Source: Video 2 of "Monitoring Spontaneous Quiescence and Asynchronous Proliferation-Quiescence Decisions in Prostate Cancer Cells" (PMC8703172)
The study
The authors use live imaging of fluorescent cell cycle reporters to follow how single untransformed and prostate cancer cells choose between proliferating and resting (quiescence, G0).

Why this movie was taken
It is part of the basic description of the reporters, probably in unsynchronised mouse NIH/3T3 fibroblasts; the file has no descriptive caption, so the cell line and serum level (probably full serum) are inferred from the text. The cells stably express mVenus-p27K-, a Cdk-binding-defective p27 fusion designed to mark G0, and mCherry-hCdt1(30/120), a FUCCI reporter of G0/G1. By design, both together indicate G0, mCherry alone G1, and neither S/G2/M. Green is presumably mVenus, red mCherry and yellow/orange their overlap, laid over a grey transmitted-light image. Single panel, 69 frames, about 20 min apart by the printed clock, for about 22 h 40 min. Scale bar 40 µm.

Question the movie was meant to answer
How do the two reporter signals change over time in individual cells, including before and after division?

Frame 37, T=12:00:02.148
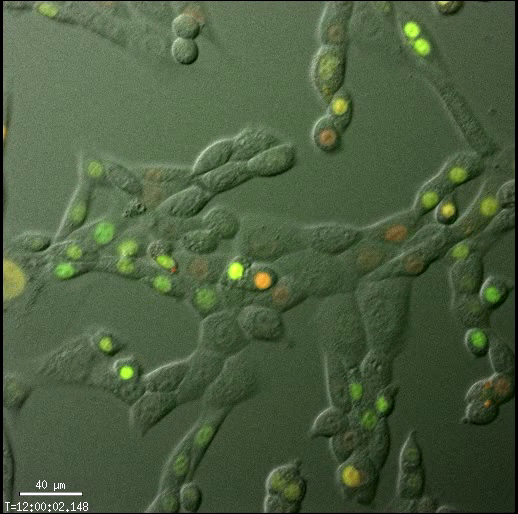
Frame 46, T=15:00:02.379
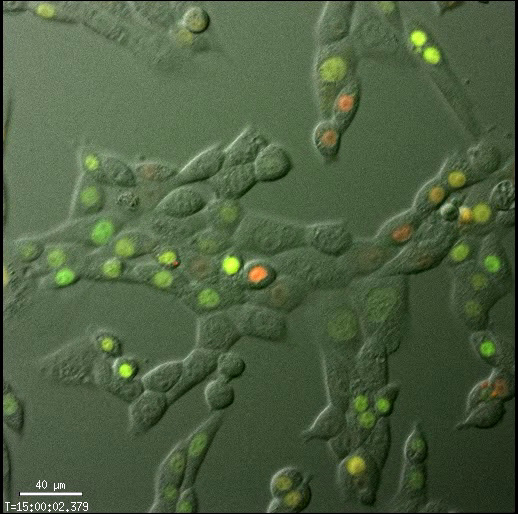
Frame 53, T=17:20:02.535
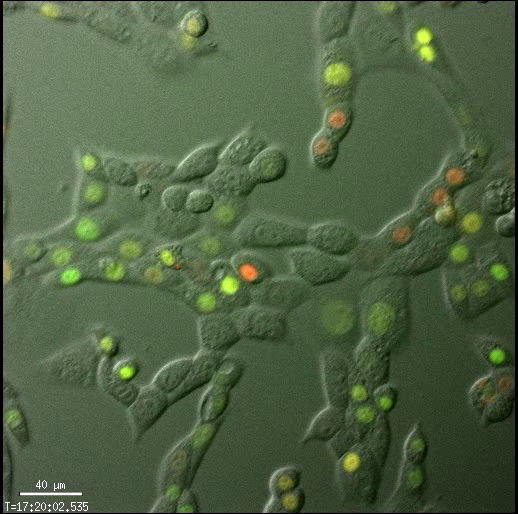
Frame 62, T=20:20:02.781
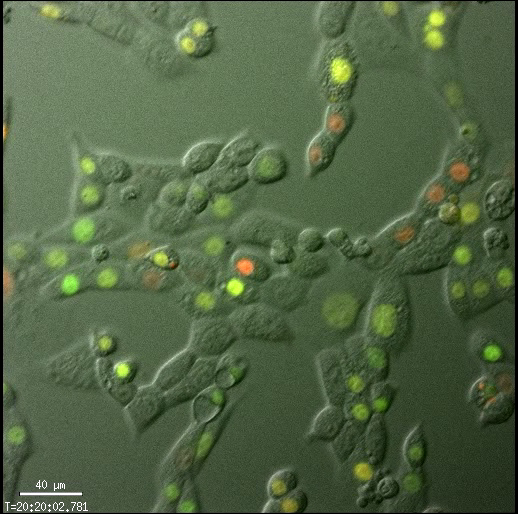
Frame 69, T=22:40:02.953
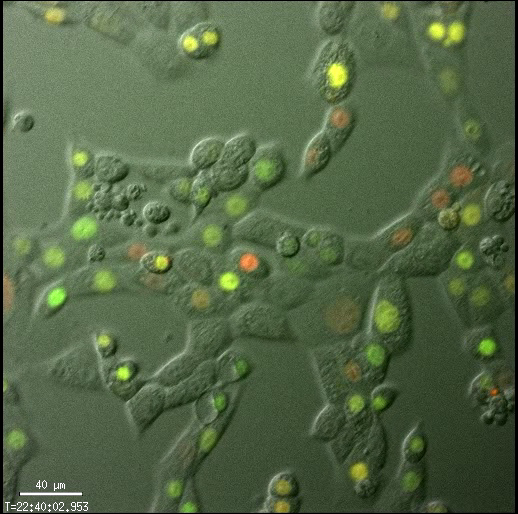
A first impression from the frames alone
Two undivided large cells regain p27K- when they would be expected to have divided, and one then moves on to Cdt1 alone. Seen: both cells are reporter-dark with large nuclei. They gain nuclear mVenus within about an hour of each other (near 13-14 h) with no rounding or division visible. The right one lost weak mCherry by about 2 h. The upper-edge cell that also lost mCherry by about 2 h divided near 11 h 40 min, and newborn cells usually regain mVenus one to three hours after division, so the right cell's mVenus returns about when daughters' would. The left cell then loses mVenus after about 21 h and shows dull mCherry. Known: premature APC/C-Cdh1 activation can take G2 cells out of the cycle without mitosis. Inference: mitosis was skipped, giving a 4N G1-like state that may go on to re-replicate. The near-synchrony suggests the neighbours may be sisters sharing inherited damage. A division-independent route into the double-positive state would mean the reporters cannot separate 2N rest from 4N exit.

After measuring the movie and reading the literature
Large cells regain rest marker without dividing
In five mouse cells across two movies, a marker of rest switched on after hours of darkness with no division seen; only one showed the earlier marker loss and only one moved on to the G1-like colour.

The decisive tests, DNA content and an S/G2 marker, cannot be run on these movies. What can be tested is whether the rest reporter returns without a division.

It does, in five of five cells that were picked for switching on (four clear, one weaker): four here and one in Video1. The right cell is the most complete. Dull Cdt1-mCherry fades by 2-3 h, the nucleus stays dark, and mVenus returns at about 13.3-14 h. The left cell is dark from the start, gains mVenus at 12-13.5 h, and from about 20.7 h loses it while keeping Cdt1. Frame by frame each stays one undivided cell, though the right nucleus is indistinct in frames 26-33. Divisions in the same views are obvious: a spindle cell at frames 6-7 and an upper-edge cell at 35-36, the latter 9-10 h after losing mCherry; that timing control is a single cell.

A third large cell near the top switches on at about 11 h without dividing, and a vesicle-bearing cell probably does at about 17 h. The Video1 cell is dark for 15-16 h while two neighbours divide. The two clocks agree almost exactly, so Video1 is probably the same run rather than an independent repeat.

The best reading is exit from S/G2 without mitosis, about 60%. Only the right cell shows both Cdt1 loss and mVenus return; only the left reaches Cdt1 alone. Several results do not help. The right nucleus does not enlarge, the upper one shrinks, and three of five nuclei overlap in size with ordinary mCherry-only nuclei. The fading red signal is small beside the red scatter of blank spots. Red/green ratios overlap those of true daughters except in the redder upper cell. Aborted S phase, reporter re-expression and quiet endomitosis remain open. Cause, 4N content, sisterhood, damage and re-replication are untested.

The parts of the source paper read do not mention this. Its cartoon sends dark cells only to division, and Fig. 1H appears to crop this movie without remarking on the top cell. Image3, Image4 and Figs 2-5 were not viewed. Division-free exit to a G0/G1-like state is established after mitogen loss or CDK4/6 inhibition, cyclin E and DNA damage. What is left is a small, apparently spontaneous case with this reporter pair, and a caution that it may not separate resting 2N cells from undivided ones. Following every dark cell, then measuring DNA, EdU and geminin, would decide it.

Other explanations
1. Mitosis missed between frames or hidden: about 0.05. Against: control divisions leave two cells for many frames; one nucleus stays in each cell. For: right nucleus indistinct in frames 26-33.
2. Endomitosis, slippage or failed cytokinesis without clear rounding: about 0.12. For: upper cell is compact at about frames 17-33; right nucleus is irregular or bean-shaped near frames 57-61. Against: no multiple or visibly condensed nuclei.
3. No completed replication (aborted S, or reporter loss and re-expression at 2N): about 0.18. For: DNA not measured; right area does not increase. Against: the normal order of reporter loss in the right cell.
4. Overlying newborn cell or colour bleed: about 0.05. Against: glow fills the large cell's own nuclear outline in left, right, upper and Video1 cells. Bleed could affect red but not the green return. It cannot explain the left cell's late red, which stays at 20 as green falls to 7.
5. Polyploid beforehand with a long cycle: compatible with 1-3; does not by itself explain mVenus return without mitosis.

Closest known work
Nearest: PMC10338338 (Cornwell 2023; opened, passages): after mitogen loss or CDK4/6 inhibition up to 15% of post-restriction-point MCF-10A cells enter a G0-like 4N state without mitosis. Same: no division before a G0-like state. Differs: induced, DNA and CDK2 measured. Left as new: five cells with no known treatment, seen with the p27K-/Cdt1 pair in probable NIH/3T3; no DNA proof.
PMC7619399 (opened, passages): FUCCI shows direct G2-to-G1 passage then S phase in about one third of cyclin-E-expressing cells. Same kind of sequence; differs: driven by cyclin E.
PMC12316910 (opened, passages): G2-to-G1 collapse in RPE1 FUCCI cells after DNA damage, p53/p21-dependent. Differs: damage given.
Not opened, search opening only: PMC12871375 (drug-induced polyploid G0), PMC3277280 (FUCCI, drug-induced endoreplication). The original mVenus-p27K- paper (Oki 2014) was not found, so I cannot say whether it reports such cells.

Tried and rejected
Fixed-threshold nuclear census merged neighbours, replaced by local half-maximum areas; some fits still failed (right cell, frames 2-5). Red/green ratio as a mark of division-free onset: rejected. True daughters span 0.43-0.83 (one noisy pair to 1.07 near onset); left 0.73-0.85, right 0.58-0.79, Video1 0.60-0.83, vesicle cell 0.50-0.66, upper 0.83-1.1, so the upper cell is redder than most daughters but the others overlap. Backward tracking jumped to neighbours near onset, so earliest values there are ignored. Upper-right cell rounding at frames 39-43 as possible slippage: not used, origin of the small rounded cell not resolved. Whether Video1 shows the same field: no match found. No frequency computed.

